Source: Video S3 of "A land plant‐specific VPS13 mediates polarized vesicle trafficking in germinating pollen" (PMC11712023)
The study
The authors screened for Arabidopsis thaliana mutants whose pollen fails early after pollination, found the gene AtVPS13a (a VPS13-family protein; such proteins are generally thought to move lipid between organelles), and study what it does in pollen.

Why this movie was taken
To follow AtVPS13a and secretory vesicles in the same living grains. Dual reporter pollen in liquid germination medium with epibrassinolide, on a glass-bottom dish; confocal, one frame per minute, printed clock 1 to 60 min. AtVPS13a carries Venus at its own genomic locus; mCherry:RabA4B, driven by the UBQ10 promoter, marks secretory vesicles. Four panels: AtVPS13a:Venus (top left), bright field (top right), mCherry:RabA4B (bottom left), merge (bottom right). The two fluorescence panels appear in false colour, apparently by intensity (purple/blue low, yellow/red high; no colour key). The paper notes pollen-wall autofluorescence in Venus images, so the grain outline may not be reporter signal. Scale bar 20 µm.

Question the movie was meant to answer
How are AtVPS13a and RabA4B-marked vesicles distributed in each grain over time, and how do the two distributions compare in place and timing?

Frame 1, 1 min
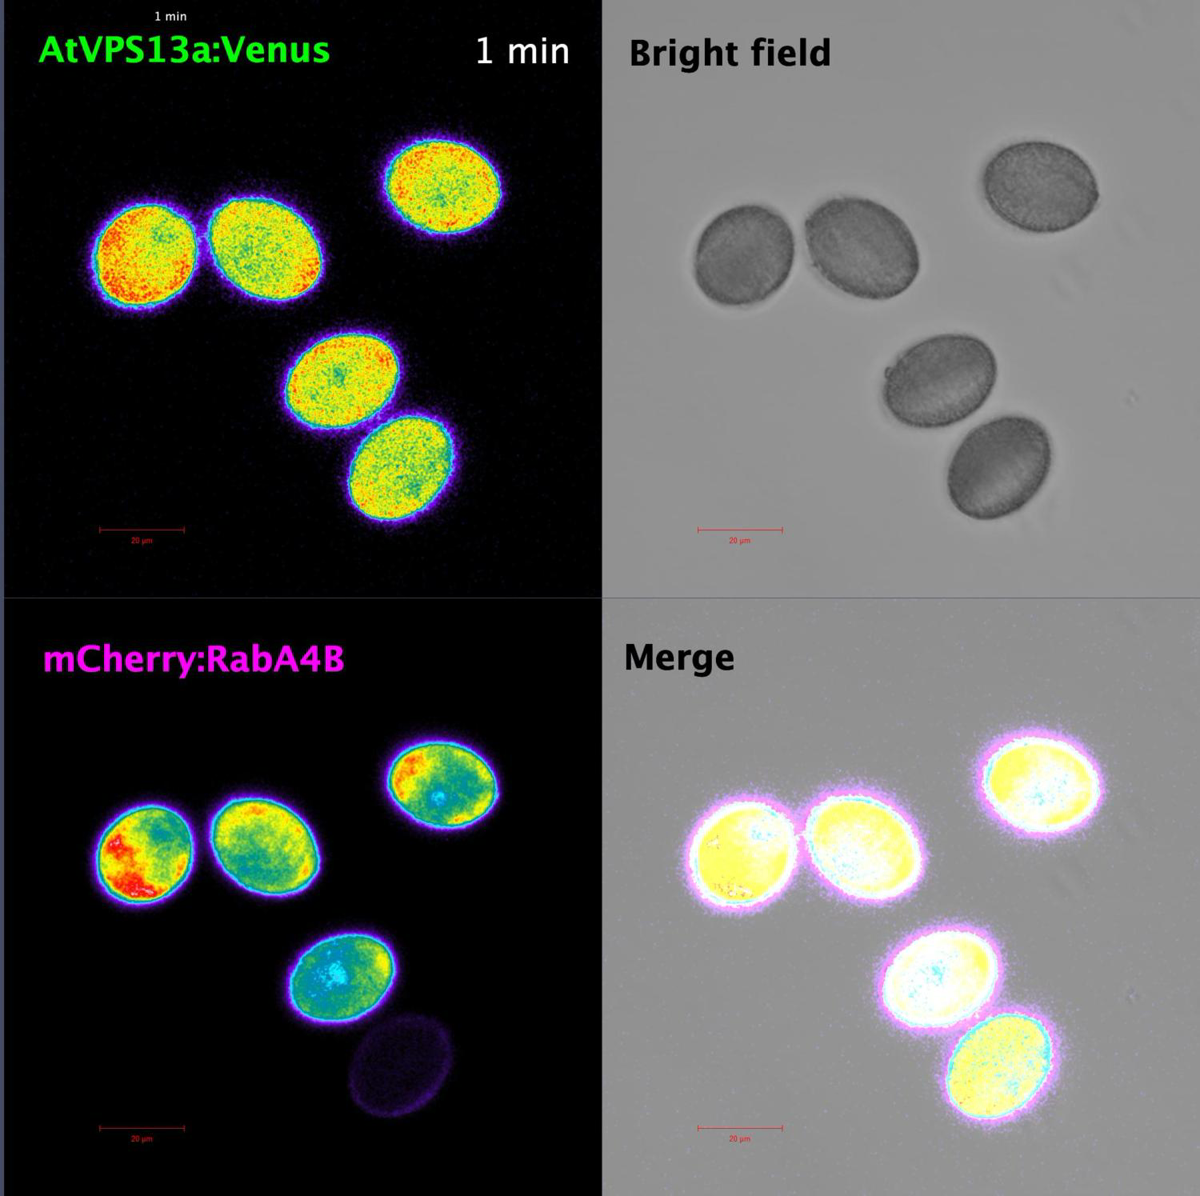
Each Arabidopsis grain is a large vegetative cell carrying two sperm cells inside a patterned wall. To germinate, it must hydrate, choose one site, usually at an aperture, and send secretory vesicles there with membrane and wall material for a tube. RabA4B, a Rab GTPase, marks those vesicles. VPS13 proteins elsewhere bridge organelles and pass lipid between them, so the test is whether AtVPS13a gathers at the chosen site, and whether it does so before, with or after the vesicles.

All five grains are plump, apparently hydrated ovals, and none has a tube. AtVPS13a is spread through the cytoplasm of every grain, only modestly richer toward parts of the periphery. RabA4B is already more uneven, favouring one side or end in several grains. In the leftmost grain, both are strongest on the same side. This could be early polarity, or simply cytoplasm displaced by other organelles. Small interior zones low in both markers are probably nuclei or the sperm cells.

The lowest grain has AtVPS13a but almost no mCherry:RabA4B, probably because the transgene is segregating among haploid pollen. It also shows that Venus contributes little to the mCherry channel. The merge is too saturated to judge overlap.

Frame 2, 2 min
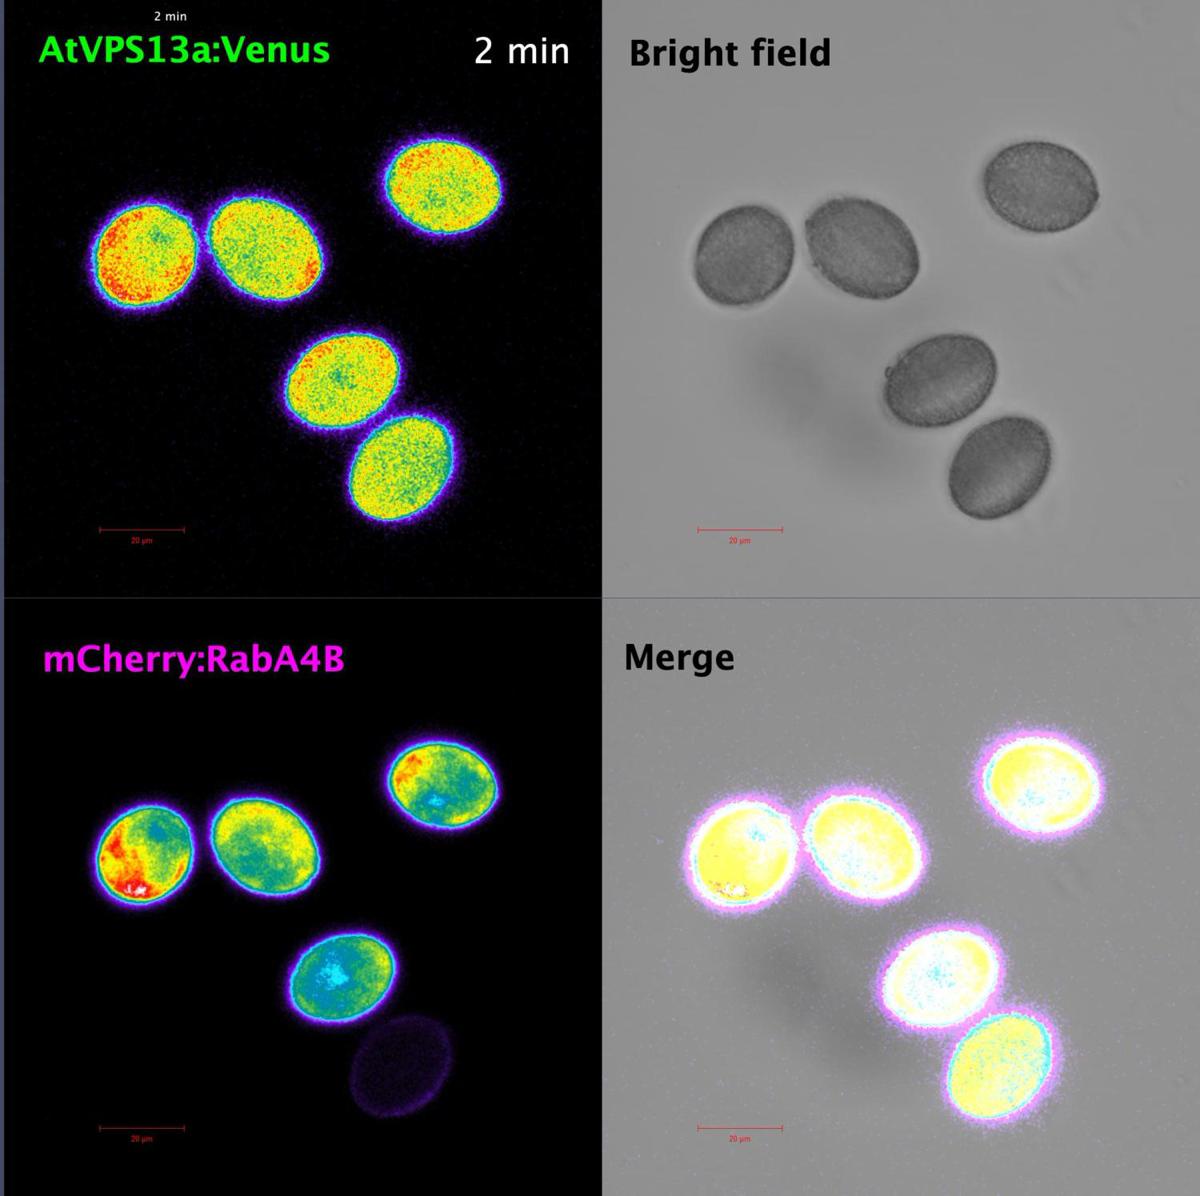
The grains are still rearranging their cytoplasm and have not started tube growth: all five keep their shape and none bulges.

RabA4B vesicles shift their patches slightly within a minute, as expected if cytoplasmic streaming carries them. In the leftmost grain they remain concentrated along the same side, and a small cortical cluster at the lower part of that side now looks denser, probably at the top of the display range. AtVPS13a is also richest along that side, but as a broader, shallower crescent, so the two agree in general region rather than in detail.

The neighbouring grain agrees less well: AtVPS13a is slightly enriched at the end facing away from the leftmost grain, whereas RabA4B spreads along the upper flank and toward that end. Neither marker has committed to a single focus. One minute of change this small cannot separate emerging polarity from streaming, and gives no order between the two.

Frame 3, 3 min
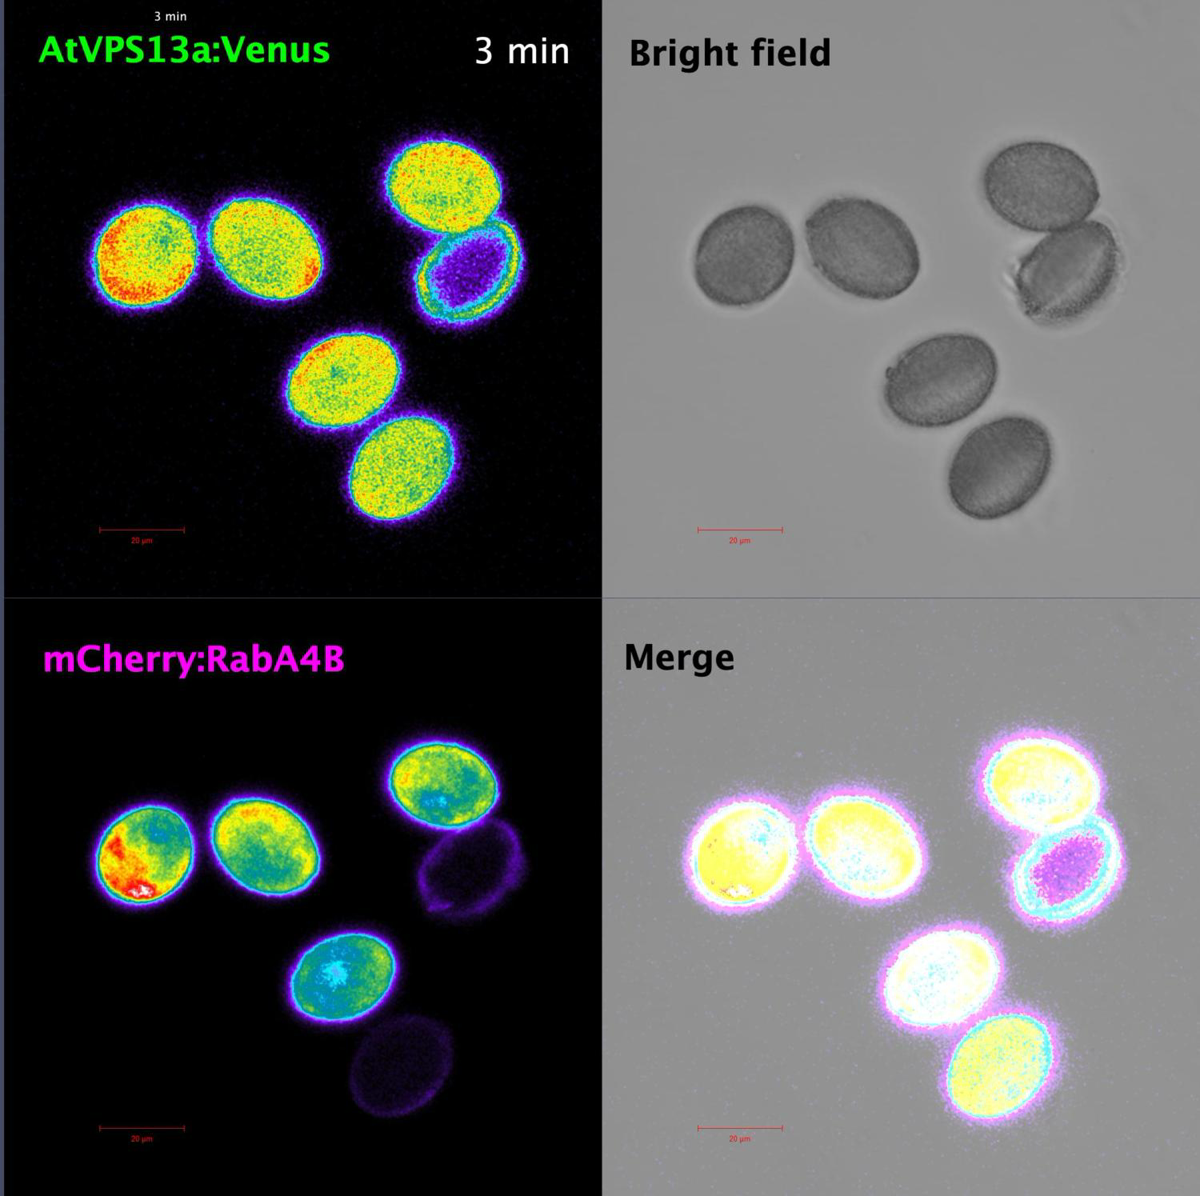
The five original grains are still ungerminated, and their vesicles keep being redistributed. In the upper right grain, the RabA4B patch at one end weakens within a minute, so it was probably a passing accumulation rather than a committed site. The leftmost grain keeps its RabA4B-rich side and dense cortical cluster, with AtVPS13a again in a broader crescent there. Its neighbour's AtVPS13a-rich end also persists, while RabA4B is strongest along the upper flank.

A sixth grain has drifted in against the upper right grain, perhaps the out-of-focus shadow that has now gone. It looks pale and folded in bright field, and its interior has little of either signal, so it is probably collapsed or dead, though an aborted grain would look similar. Its Venus-channel rim is nonetheless fairly strong, consistent with wall autofluorescence. Thin peripheral Venus signal in living grains therefore needs caution; the broader crescents extending into the cytoplasm are safer evidence for AtVPS13a.

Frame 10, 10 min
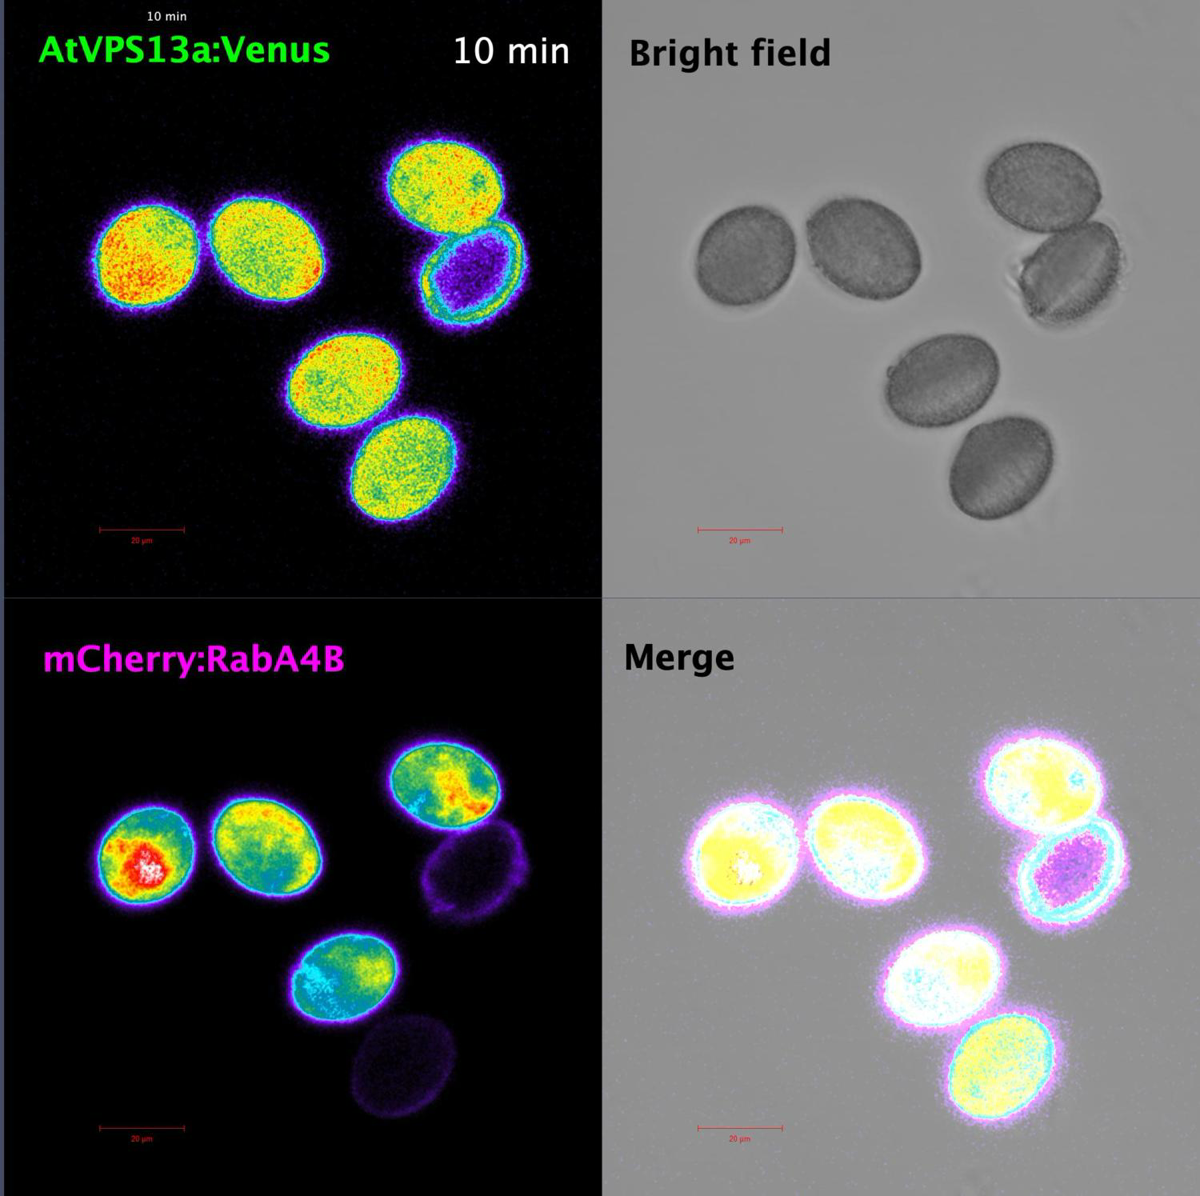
The grains are still ungerminated, but their vesicle pools have moved far enough to show how provisional the early accumulations were. In the leftmost grain, the RabA4B cluster left the lower cortex between about 5 and 7 min and gathered into a dense, rounded mass deeper in the section, so the cortex where it first sat was not a settled tube site. AtVPS13a followed the same shift, its side crescent becoming a broader enrichment over that region, with no clear lead by either marker. This could be internal pooling, or a site on the grain surface above or below the focal plane.

In the upper right grain, RabA4B moved through the middle toward the end touching the collapsed grain, strengthening from about 8 min. AtVPS13a rose at that end over the same minutes, but only to about 5% above its grain average, against about 20% for RabA4B, so the two agree in place while differing in contrast. In the middle grain, a RabA4B-poor zone, probably nuclear, shifted toward one end as vesicles enriched the other. Its neighbour's flank patch strengthened, then faded, while its AtVPS13a-rich end persisted.

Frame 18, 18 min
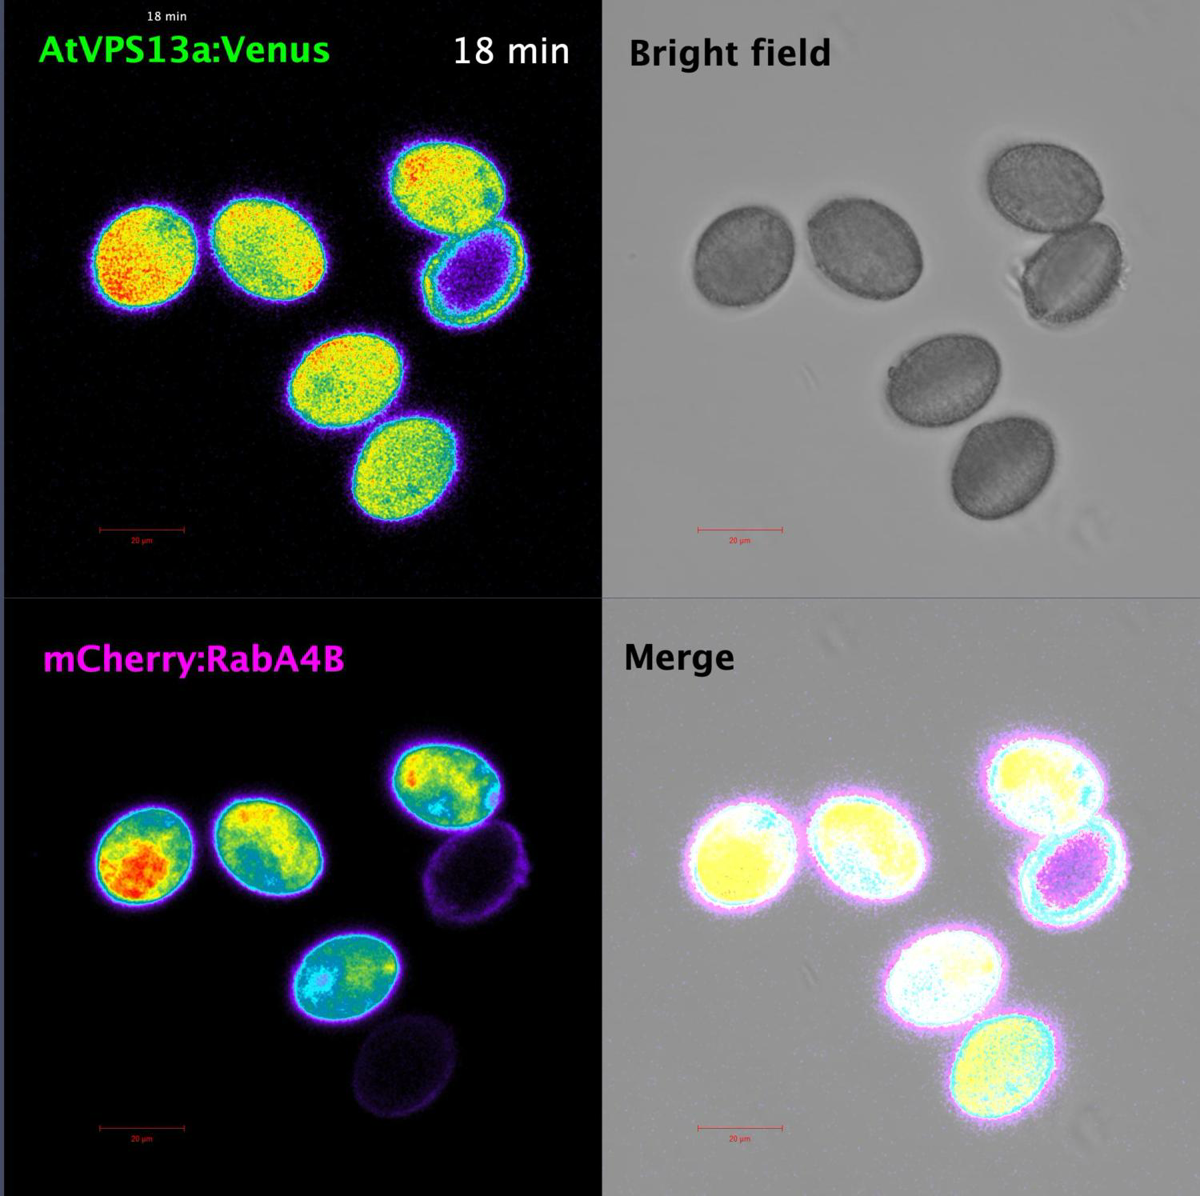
The grains are still searching rather than committed: after 18 min none has bulged, and their vesicles keep pooling and dispersing over minutes, most simply explained by streaming cytoplasm. The upper right grain shows this best. Its RabA4B accumulation beside the collapsed grain dispersed by about 13 min, so it was another passing one; vesicles then spread through the middle and gathered at the opposite end, where they were also rich at the start, with a small dense focus by 18 min. AtVPS13a rose at that end over the same minutes, with no resolvable lead. Both could simply be following cytoplasm displaced by a nucleus or other organelle.

The leftmost grain holds its RabA4B mass throughout, but by 18 min the mass loosens and extends back toward the lower cortex, within the broader AtVPS13a-rich side. Its neighbour's AtVPS13a-rich end gained a RabA4B cluster around 11–13 min; both markers then dipped there by 16 min and recovered by 18 min, as a zone low in both drifted past. The dip was small for AtVPS13a and large for RabA4B, so the two moved together at different strengths. In the middle grain, a faint RabA4B spot at one end is too new to interpret.

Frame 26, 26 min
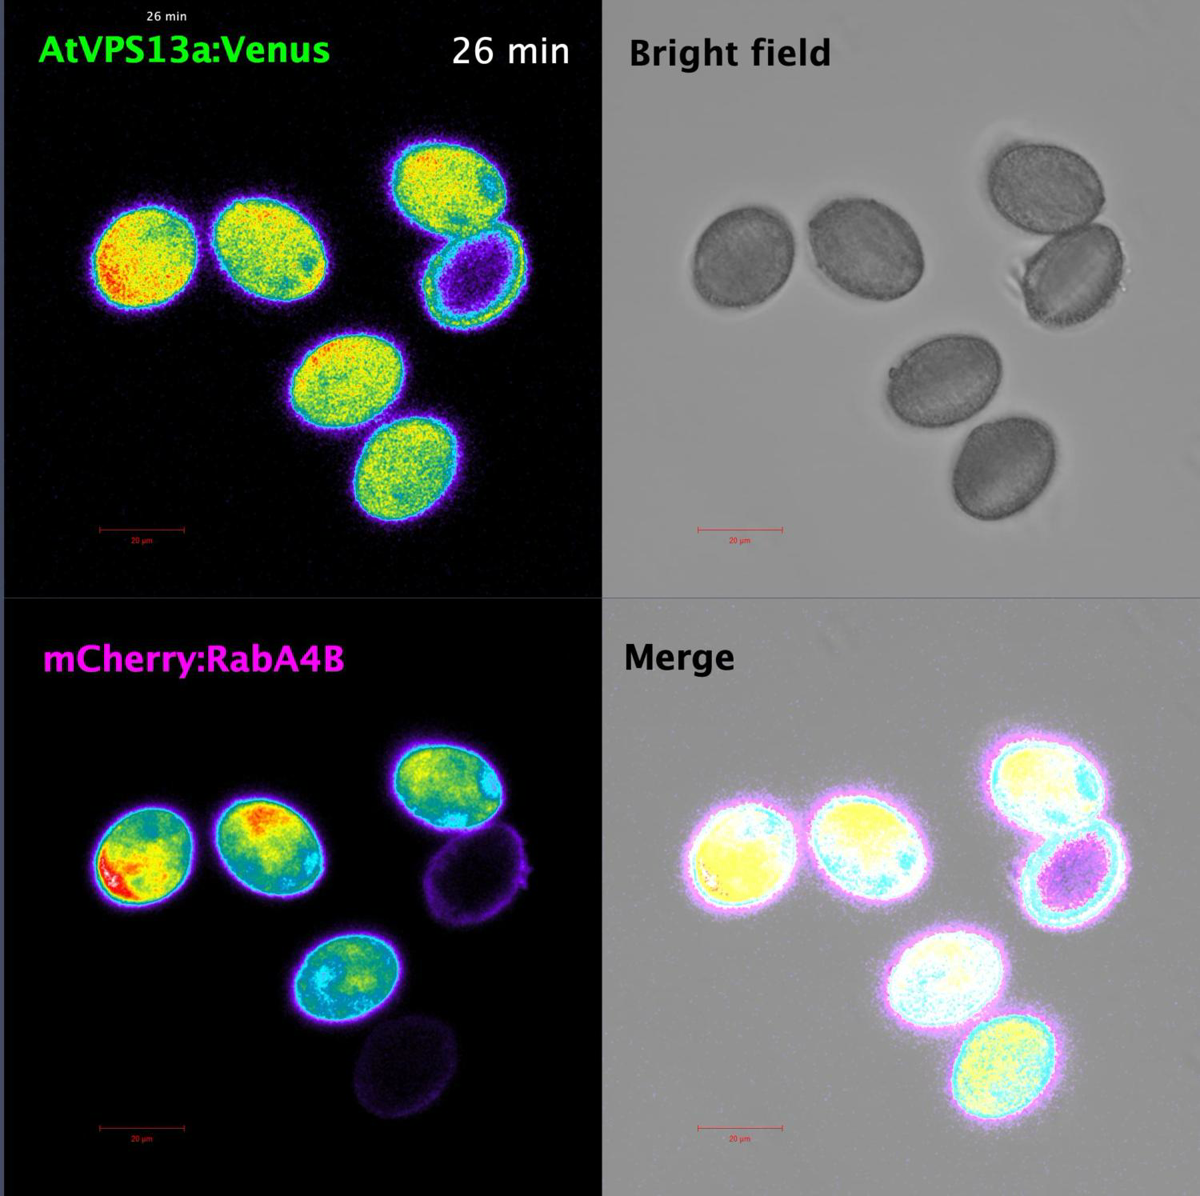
The leftmost grain is now the best candidate for a polarised site, because its vesicles have returned to the lower cortex they occupied at the start. Its RabA4B mass reached that cortex by 21–22 min, loosened at 23 min, then re-formed by 25–26 min as a dense crescent against the wall. AtVPS13a narrows toward the same side, with no resolvable lead. The return weakens my 10 min reading that this site had been abandoned; the cortex may be capturing vesicles repeatedly before holding them, though circulating cytoplasm could do the same. No grain has bulged.

In its neighbour, RabA4B builds along the upper flank from about 22 min, with a milder AtVPS13a rise. Both markers weaken at the opposite end by 23–24 min as a zone low in both, probably an organelle, moves in. The upper right grain lost its RabA4B focus by 21 min but gathered vesicles and AtVPS13a at the same end again by 25–26 min, so that end is a recurrent one. In the lowest grain, AtVPS13a became about 10% richer at the end facing the middle grain from about 22 min. The middle grain's AtVPS13a-rich upper flank still lacks a matching vesicle cluster.

